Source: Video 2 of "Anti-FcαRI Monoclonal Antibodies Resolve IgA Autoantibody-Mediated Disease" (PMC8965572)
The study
The authors build a mouse model of the skin disease linear IgA bullous disease. Mice lack the human IgA receptor FcαRI, so they use transgenic mice with human FcαRI on neutrophils, and inject human IgA against mouse collagen XVII (anti-mCOL17 hIgA), the autoantigen.

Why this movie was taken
Intravital imaging of ear blood vessels in anaesthetised FcαRI/LysEGFP mice, 48 h after ear injection. Neutrophils carry EGFP (green); no vessel dye is mentioned. The text lists three conditions: PBS; anti-mCOL17 hIgA (35 µg); anti-mCOL17 hIgA plus systemic MIP8a, a monoclonal antibody against FcαRI designed to block it. On-screen labels name the condition; the first frame is PBS and the last is hIgA + MIP8a, so the clips appear to play one after another, probably with the clock restarting each time (unsure). 10x lens, one frame per 0.5 s for about 20 min per recording; printed clock; scale bar 10 µm.

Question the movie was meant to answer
Do number, position and movement of neutrophils in and around ear vessels differ between the three treatments, and how?

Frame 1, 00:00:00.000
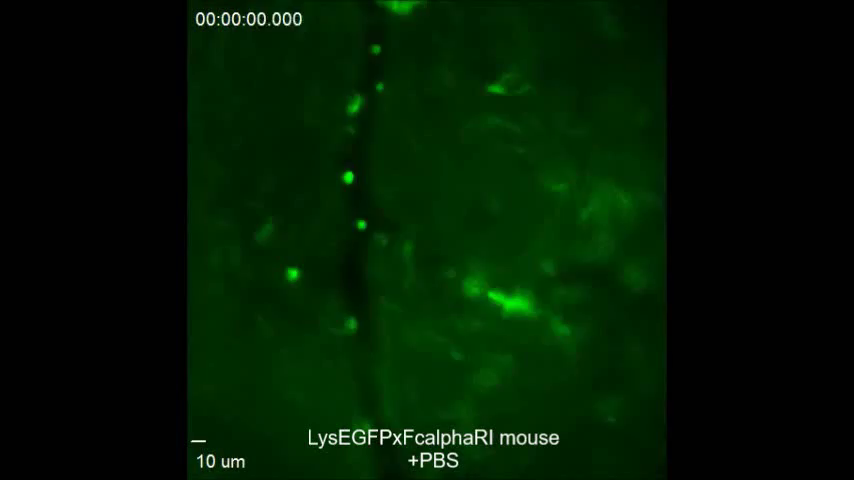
In this mouse ear skin, a small vessel, probably a postcapillary venule, crosses the dermis as an unlabelled dark channel roughly 20 µm wide, outlined by the glow of the surrounding tissue. Neutrophils carry EGFP driven from the lysozyme M locus, which in other work also marks monocytes and macrophages more weakly. In venules generally, neutrophils tether and roll on selectins, arrest through β2 integrins, crawl and then cross the wall when tissue signals call them. These neutrophils also bear human FcαRI, so IgA bound to collagen XVII at the dermal-epidermal junction could activate them; activated neutrophils can release LTB4, which recruits more. The experiment asks whether the IgA drives this recruitment and whether blocking FcαRI with MIP8a stops it.

This is the PBS baseline, 48 h after injection. Only about half a dozen compact, rounded EGFP-positive cells, each under about 10 µm, lie in or along the vessel, several at its margin, and one similar cell sits apart in the tissue. That fits sparse surveillance rather than an infiltrate. One frame cannot separate rolling from firm adhesion. The larger, irregular bright bodies away from the vessel are probably resident myeloid cells or autofluorescent hair-follicle structures, so I would not count them as recruited neutrophils.

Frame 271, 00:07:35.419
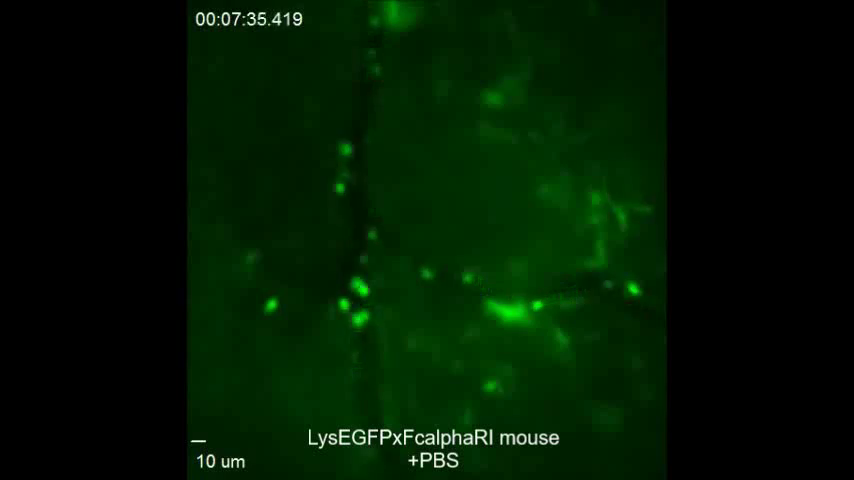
Neutrophils in the PBS ear roll along the vessel wall, and only an occasional cell settles for a while. Their pattern along the vessel keeps rearranging over about a minute: a group of about five near the wall at 3:48 has dispersed by 5:01, and another lies farther along, beside a side branch, at 7:35. Between views about 7 s apart the pattern advances along the main vessel, past the side-branch junction, at roughly 2–3 µm/s. That pace and the compact, round shapes fit selectin-mediated rolling. Skin venules can support such rolling even at rest, and handling or injection can add to it.

One dim neutrophil near the junction is different: it holds its place on the wall from about 6:40 to 7:14, within 3 µm or so, so firm adhesion lasting at least half a minute occurs here without IgA.

Neutrophils also appear in the side branch, six or so in a row at 3:48 but one at 5:01, so traffic comes in bursts. The first frame's half-dozen therefore understated the baseline, though focus drift affects counts too.

The lone tissue cell crawls about 20 µm in the first four minutes, near 5 µm/min, while the tissue around it shifts only about 4 µm, and then it stalls. It is probably an interstitial neutrophil or monocyte. No accumulating infiltrate is evident.

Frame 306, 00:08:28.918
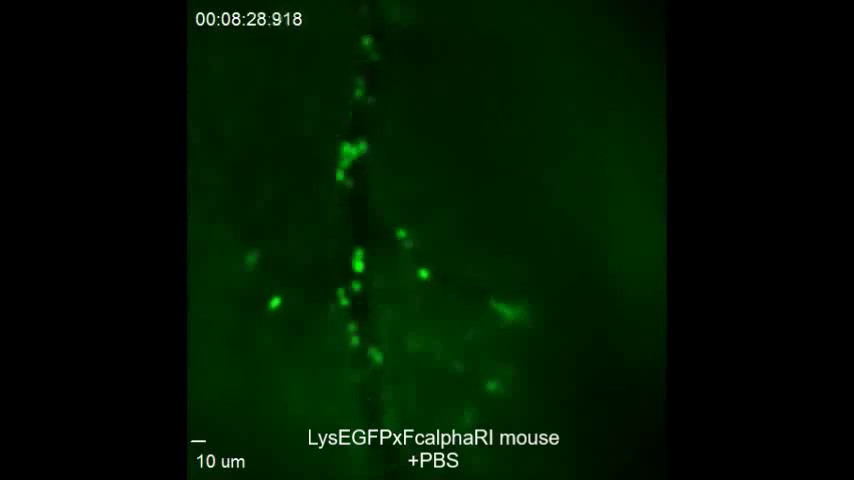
Neutrophils in the PBS ear are rolling, and in the side branch the direction can now be read: they travel toward the main vessel. From 8:02 to 8:29 what appears to be one cell covers about 40 µm, a steady 1.5 µm/s or so by the scale bar. That is far slower than free blood flow and roughly ten times faster than typical intravascular crawling, so selectin bonds forming and breaking under flow probably set this pace. A feeder joining a larger vessel also supports the venule reading.

Near the junction another neutrophil holds its place over the same period, so firm adhesion, presumably through integrins, occurs here without IgA, at least briefly.

The main vessel carries more visible cells, about 15 against 10, including a group of five that has bunched near one wall. A focus shift, which also dims the large tissue bodies, may contribute. No neutrophil visibly exits, and the lone tissue cell barely moves.

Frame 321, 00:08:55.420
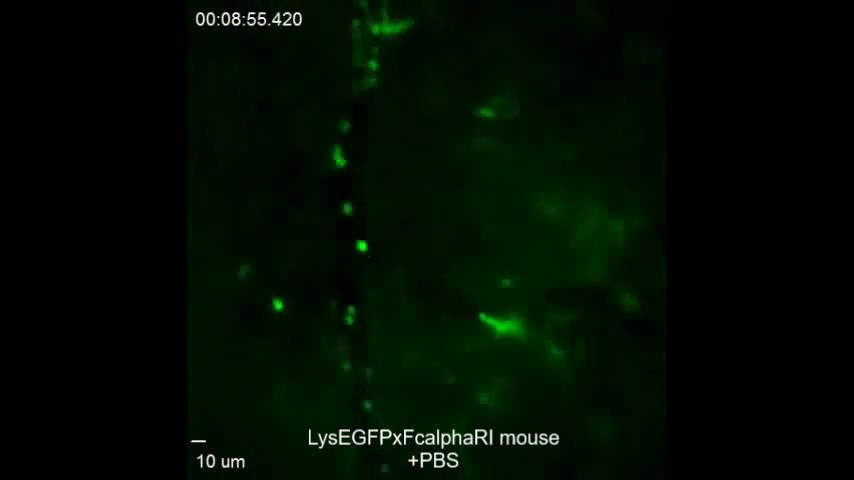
Neutrophils in the PBS ear are draining from the side branch into the main vessel. The bright cell tracked in the branch covers roughly 45 µm at about 1.7 µm/s and by 8:55 is rolling inside the main channel. Its steady pace across the junction suggests it does not arrest where the two flows meet.

The neutrophil I called firmly adherent near the junction lets go within about 13 s, so its hold was probably a reversible pause rather than commitment to exit.

Cells in the main vessel appear to advance from below the junction past it, some at about 3 µm/s, so the branch feeds in with the flow, as in a venule. The five-cell group has broken up; two cells lie near that wall, perhaps a favoured adhesive patch.

The lower segment is sparser, and the lone tissue cell stays put. Irregular tissue bodies sharpened with focus, so they are not new recruits. No exit is visible.

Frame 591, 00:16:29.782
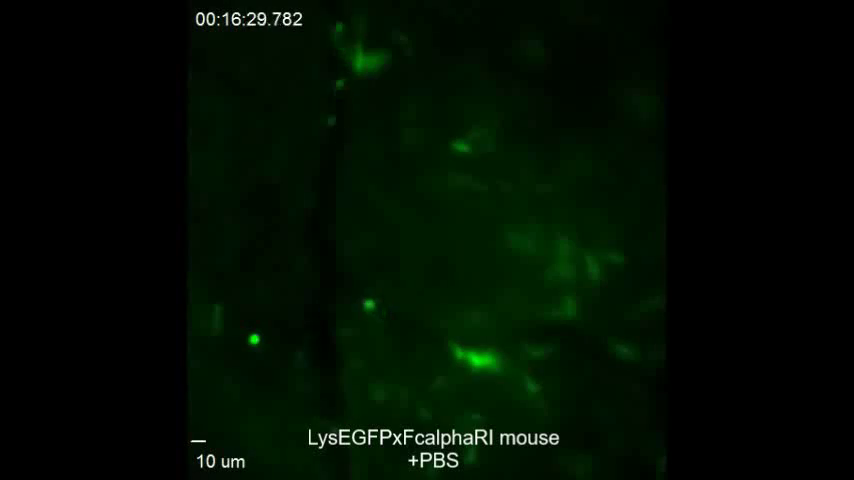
Neutrophils keep passing through the PBS venule in bursts, and almost none stay behind. About seven gather near the junction at 10:08, and at 13:56 cells occupy both the branch and the downstream channel. Roughly ten line the main vessel at 15:09, but only three or four remain at 16:29, all downstream, plus one in the branch. At the earlier 1.5–3 µm/s, a roller would cover about 120–240 µm in those 80 s, so transit alone could clear most of this segment. Weak, reversible selectin bonds without lasting integrin arrest would explain this, although focus may hide some cells.

Several neutrophils briefly line up at the edge of a large irregular tissue body, where the branch passes, then largely disappear. They are probably rollers in the branch rather than cells gathering on that body.

The lone tissue cell now moves only with its surroundings as the field drifts, so it is stationary; its crawl ended in the first minutes of the recording. No infiltrate builds up.

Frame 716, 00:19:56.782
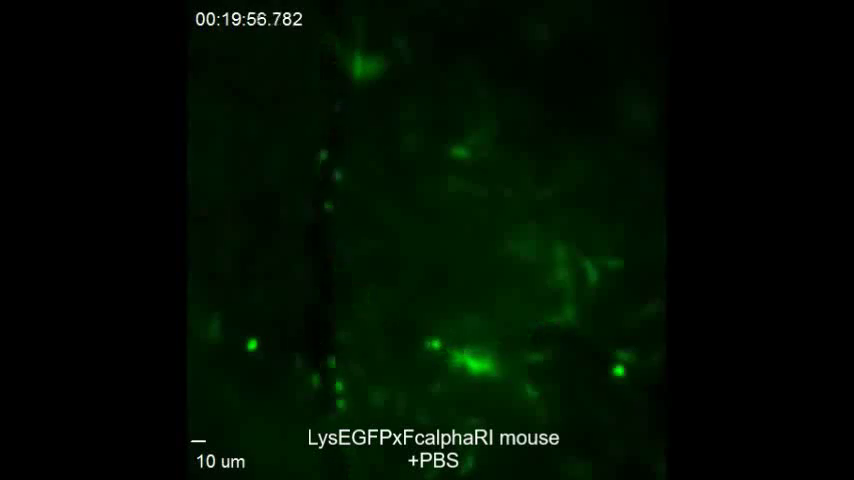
Neutrophil traffic through the PBS venule goes on in bursts but has thinned to about half its opening level, with no net gain. The main vessel holds only a few cells at 17:03, about eight to ten at 17:36 and 18:10, about five at 18:43, and seven at 19:56; over all views the bright cells average four or five now, against nine in the first three minutes. Rolling set off by handling may be wearing off, although the focus shift could hide some cells. The last seven form a downstream trio and a fresh group of four below the junction. Because the occupied positions keep changing, this is probably turnover of rollers on endothelial selectins, with few integrin arrests lasting even half a minute.

The side branch keeps supplying cells singly or in pairs. A bright, round neutrophil also appears far from the main vessel between the last views, within about 7 s, far too fast for interstitial crawling. It probably arrived by blood, perhaps upstream in the same feeder, although a focus change could have revealed it.

The lone tissue cell shifts only with its surroundings, so it remains stationary. Nearly 20 minutes of PBS thus show rolling without visible exit or infiltrate, the baseline for judging IgA.

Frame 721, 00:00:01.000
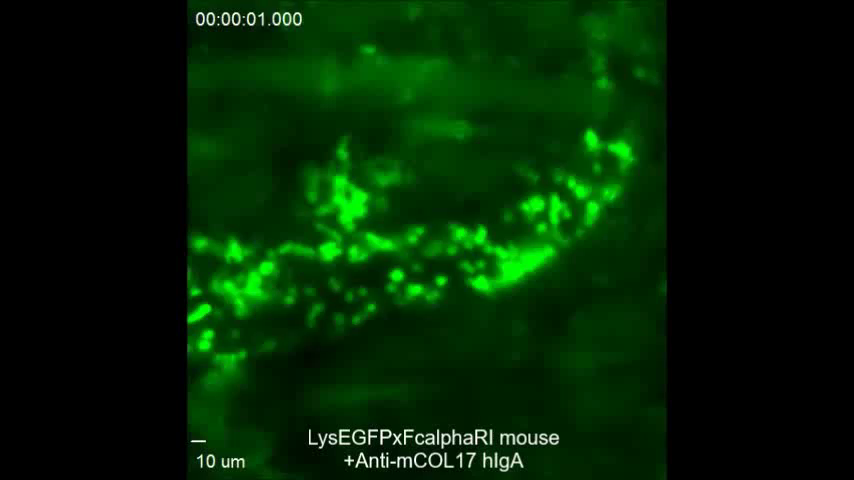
The ear given anti-mCOL17 hIgA already holds a dense neutrophil population along its vessel, so most of this recruitment happened during the 48 h before imaging. This is a new recording with its clock restarted, not a change in the PBS vessel. Well over 50 EGFP-positive cells, many merging into clumps, follow a curved vessel about 50–80 µm wide, against five to fifteen in the PBS channel. They concentrate along both margins with a sparser core, and some look elongated along the wall, which suggests adhesion and perhaps crawling. One confluent mass spans about 60 µm, and another cluster protrudes beyond the upper margin, either in a side branch or already outside.

Probably, neutrophils that engage the bound IgA through FcαRI release LTB4, which draws in more and strengthens integrin arrest. The vessel is wider and the field brighter than in PBS, so counts are not strictly comparable. One frame cannot show arrest or exit.

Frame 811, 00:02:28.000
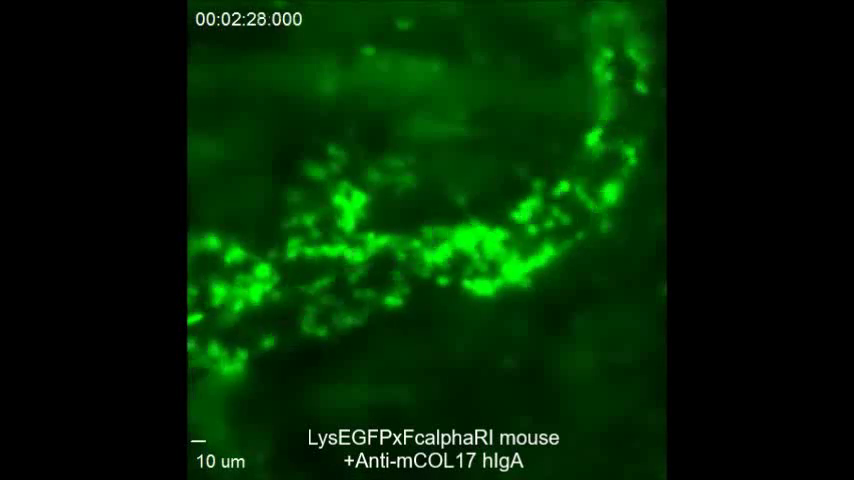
Neutrophils in the IgA-treated ear are firmly holding parts of the vessel wall in clusters, which PBS never showed, and the cells still moving have slowed. The confluent mass on the outer wall of the bend and the cluster beyond the opposite margin both keep their places for nearly two and a half minutes, so sustained integrin-mediated arrest is likely. Between them, scattered cells on the inner wall merge from about 1:14 onward into a second mass, some 60 µm long by 2:28, which appears to narrow the lumen. Arrested neutrophils probably capture arrivals through L-selectin and PSGL-1, while LTB4 from FcαRI-activated cells could reinforce adhesion; slowed flow at the narrowing is an alternative.

Elsewhere, round cells in the core and along the outer wall travel along the vessel toward the bend, the traceable ones at roughly 0.6–1 µm/s against 2–3 µm/s in PBS. In other work β2 integrins support such slow rolling [PMC9564206], though a wider vessel could also have weaker shear, and faster cells would be lost between views. Dim cells surround the protruding cluster, but I see no cell cross the wall. Cells fading in and out of the upper limb may reflect focus.

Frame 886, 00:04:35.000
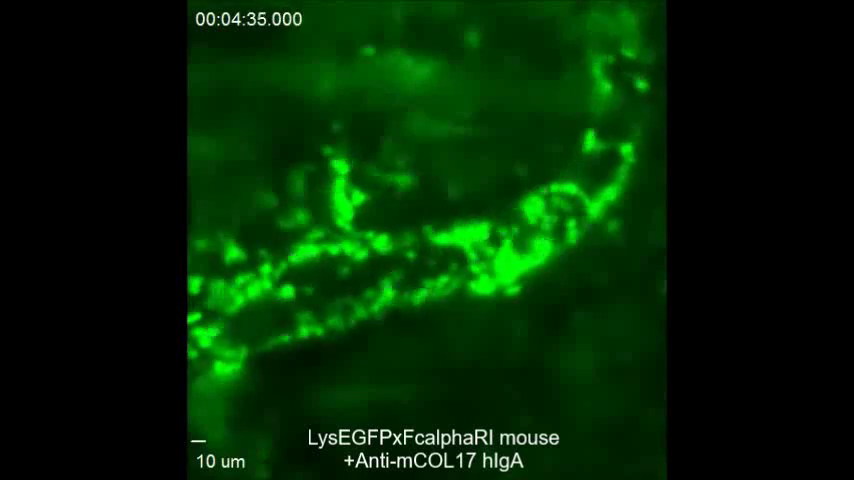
Neutrophils in the IgA-treated ear are lining both walls of the vessel more continuously, while their contacts across the lumen form and break. Left of the bend, scattered cells along the outer wall join into a nearly unbroken row of roughly 140 µm by 4:35, beside a darker core. The moving cells now creep toward and around the bend at only about 0.4 µm/s, slower than at the start. This fits rolling cells slowing and arresting on endothelium, although a focal plane moving toward the vessel's middle would also sharpen both walls and empty the core.

The outer-wall mass at the bend stays put throughout, strengthening the case for integrin arrest. The opposite mass proves looser than I suggested: it flattens against its wall by 3:55, reopening the lumen, then cells bridge the gap again by 4:35. Shear probably peels weakly bound neutrophils away as others attach.

From about 3:35 another cluster persists just above the bend. The protruding cluster lengthens from about 33 to 50 µm, mostly after 4:15, perhaps as cells file through a side branch; exit remains unproven.

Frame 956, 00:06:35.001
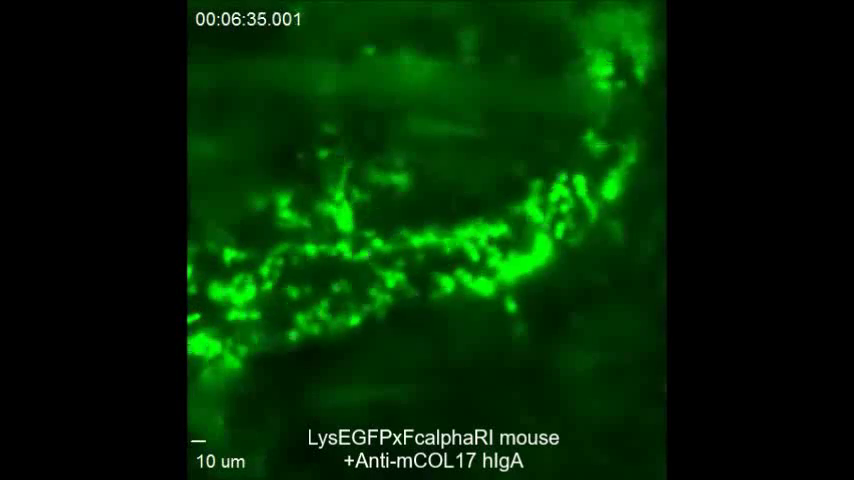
Neutrophils in the IgA-treated ear are held firmly at several points along the wall while others in the lumen exchange places. The outer-wall mass at the bend persists and becomes a smoother, elongated band by 6:35, consistent with sustained integrin arrest. It is not alone: upstream of the bend one inner-wall group has kept its place since the start of the recording and another since about 4 minutes in, and a bright patch on the outer wall just upstream of the mass also stays. The nearly unbroken outer row I described earlier did not last: after 5:35 it breaks into separate cells, some in the core, so much of it was probably weakly held, or partly a product of focus. The inner-wall mass also spreads into a longer chain, and cells above the bend become drawn out, suggesting polarisation for crawling or stretching by flow.

The protruding cluster shrinks to about half its length, mostly by 5:15, then keeps a compact base near the vessel and a thin strand behind it. Cells draining through a side branch would fit. Beside it, outside the vessel margin, one neutrophil creeps some 20 µm toward the vessel at about 10 µm/min, a crawling speed.

The best candidate for exit lies at the bend: from about 5:35 a cell projects beyond the outer wall, reaching roughly 13 µm out by 6:35, with a dimmer one farther along. A small branch remains possible.

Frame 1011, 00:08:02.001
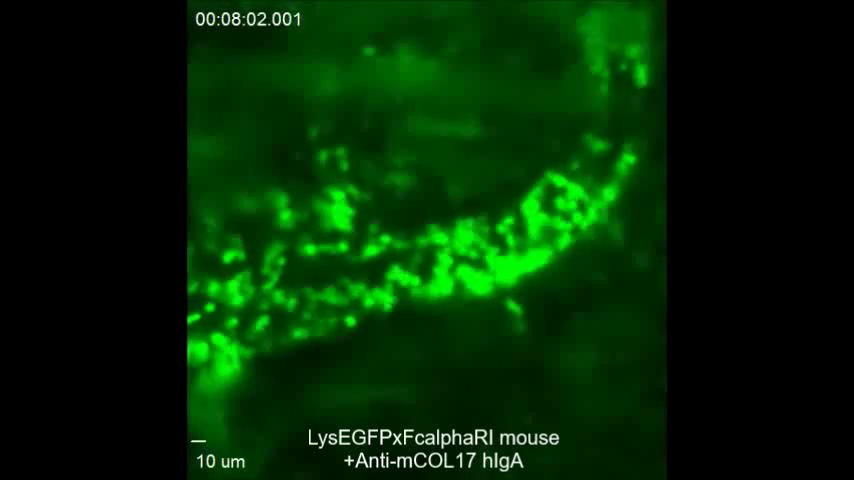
Neutrophils in the IgA-treated ear are extending their hold on the bend, so the adhesive patch now recruits along the wall and into the lumen. The outer-wall mass stays anchored, lengthens downward to about 95 µm by 8:02, and a nearly continuous row of cells lines the same wall above it. From 7:22 a column of cells bridges toward the inner wall and lasts, in changing shape, at least 40 s, longer than a passing roller would. Neutrophil-on-neutrophil capture, with LTB4 reinforcing integrins, probably explains this, although slowed flow could trap cells too. The mass also swells at 7:48 and thins again within 14 s, so its lumen-facing layer is loosely attached.

Drawn-out cells above the bend round up or regroup by 7:22, which favours transient stretching over sustained crawling. The candidate exiting cell barely advances in 87 s; it aligns with its dimmer neighbour as one thin streak, so a capillary branch is as plausible as exit. The protruding cluster keeps its base while the strand becomes separate round cells, again fitting a side branch.

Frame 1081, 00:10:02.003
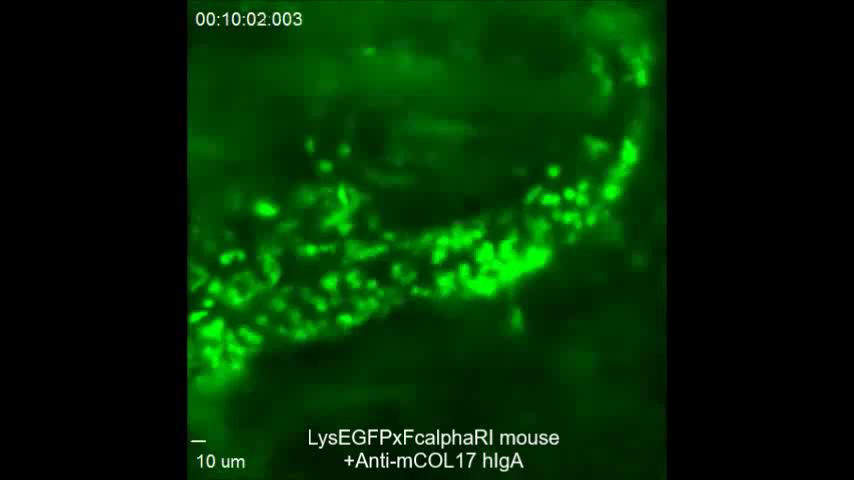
Neutrophils in the IgA-treated ear keep a firm anchor at the bend while looser cells above it come and go. The outer-wall mass persists, but its lower extension breaks up, leaving a core of about 70 µm. Bridges across the lumen rebuild, fullest around 9:22 to 9:42, then separate into individual cells by 10:02. This suggests durable integrin arrest at the wall, with weaker neutrophil-neutrophil contacts that shear can undo. The continuous row above the bend also splits, but one part thickens by 9:02 and persists as a second patch of about 40 µm.

The candidate exiting cell resumes its advance, moving about 8 µm away from the vessel in two minutes. Bright cells beyond the inner margin, beside the protruding cluster, move the other way, about 10 µm toward the vessel. These speeds, roughly 4–6 µm/min, are nearer the 10 µm/min or so of neutrophils crawling inside mouse venules [PMC4007766] than the rolling seen here. They may be cells in the tissue, but small branches remain possible. The upper part of the protruding cluster loosens while its base near the vessel stays filled.

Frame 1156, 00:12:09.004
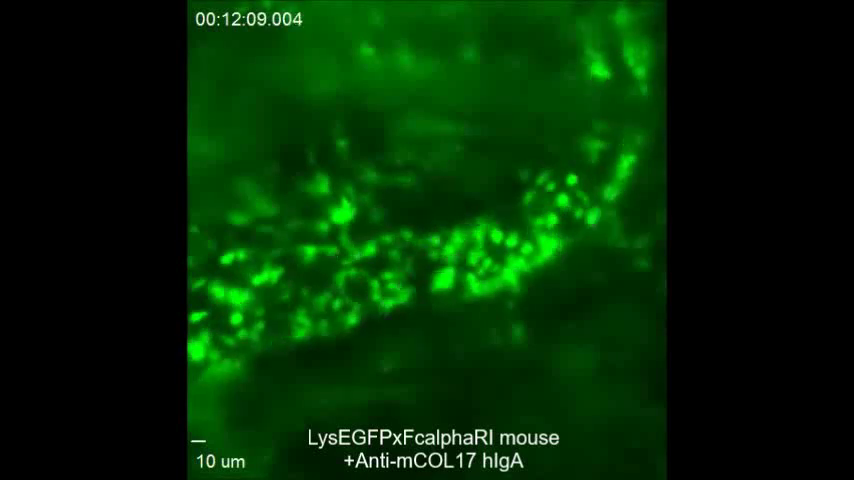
Neutrophils in the IgA-treated ear are partly letting go of their firmest anchor at the bend, while single cells elsewhere hold on. The outer-wall mass stays compact until about 11:22, then by 11:49 loosens into a thinner band facing a lumen still crowded with separate round cells. Arrest there now looks like a standing population that renews itself, rather than one fixed plug; a focus shift may exaggerate the loosening. Two small inner-wall groups keep their places throughout, consistent with integrin arrest lasting two minutes, unlike the brief PBS pauses. The patch above the bend persists too.

The protruding cluster reassembles: by 11:22 it condenses into a bright knot nearly 20 µm across, joined to the vessel by a narrow stalk through 12:09. Cells packed in a small feeder could explain this, as could a perivascular swarm.

The candidate exiting cell moves another 8–10 µm outward while dimming, again at crawling speed. It may be heading deeper, but I never see it cross the wall.

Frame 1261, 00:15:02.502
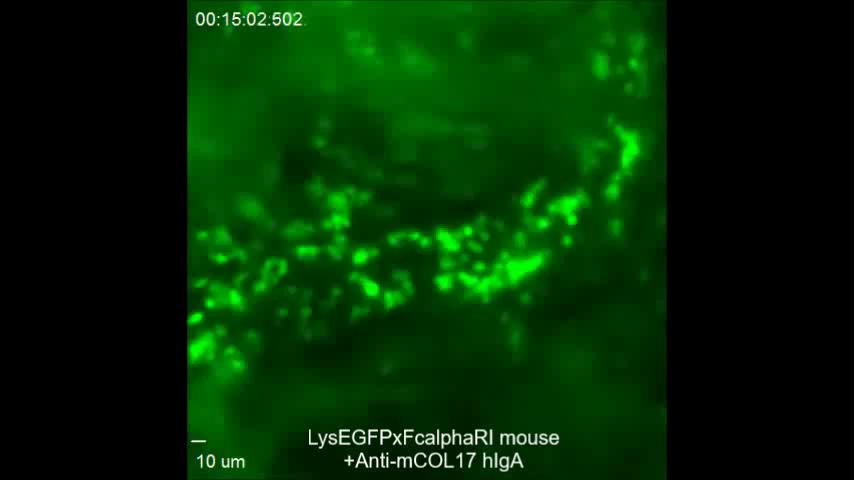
Neutrophils in the IgA-treated ear renew the adhesive patch at the bend instead of releasing it, so the loosening I described at 11:49 was temporary. The outer-wall mass thins to a slim spindle by 14:02, thickens again by 14:29 as cells bridge toward the inner wall, and by 15:02 is a compact band of about 60 µm, with the bridge mostly gone. A stable integrin-held core that repeatedly catches and sheds lumen-side cells would explain this. The second patch above the bend also persists and looks brighter and thicker by 15:02, while cells between the two thin out and then regroup.

Left of the bend, the outer wall becomes sparser and dimmer by 15:02, through departure or focus.

The protruding knot holds until about 13:09, then loosens into a chain still joined to the vessel. Cells in that chain now step repeatedly toward the vessel at roughly 0.5–1 µm/s, about the pace of cells in the main lumen, so it is most likely a side branch feeding the vessel rather than a swarm of emigrated cells. The candidate exiting cell stops making clear outward progress; a faint streak links it to the vessel, so a capillary remains plausible and exit unproven.

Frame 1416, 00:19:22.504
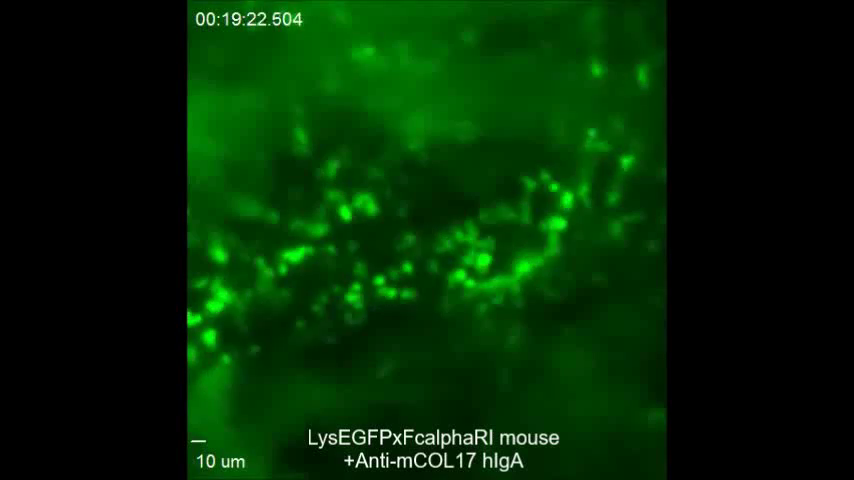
Neutrophils in the IgA-treated ear still hold the outer wall at the bend late in the recording, but as a thin lining instead of a mass. The lumen beside it crowds with separate round cells from 15:49 to 17:09, and the mass stays thick. By 17:56 its compact part is only about 30 µm long, by 18:36 it dims, and by 19:22 a slim band of about 85 µm follows the wall round the bend beside a cleared patch of lumen. Probably shear strips lumen-side cells, held by weak neutrophil-neutrophil contacts, while integrin-bound cells spread along the endothelium; a focus shift could exaggerate this.

The second patch above the bend breaks up after 15:02, leaving single cells, so its arrest was less durable than I suggested. An inner-wall group upstream, by contrast, keeps its place throughout. The protruding cluster persists, changing shape, and its cells keep moving toward the vessel. The candidate exiting cell fades in place, so exit remains unproven.

Adhesion now turns over with some net loss: the separate cells I can pick out number about 60–70 per view, down from about 90 at mid-recording, though a hazier focus contributes. Far more neutrophils remain than in PBS, as expected of established inflammation.

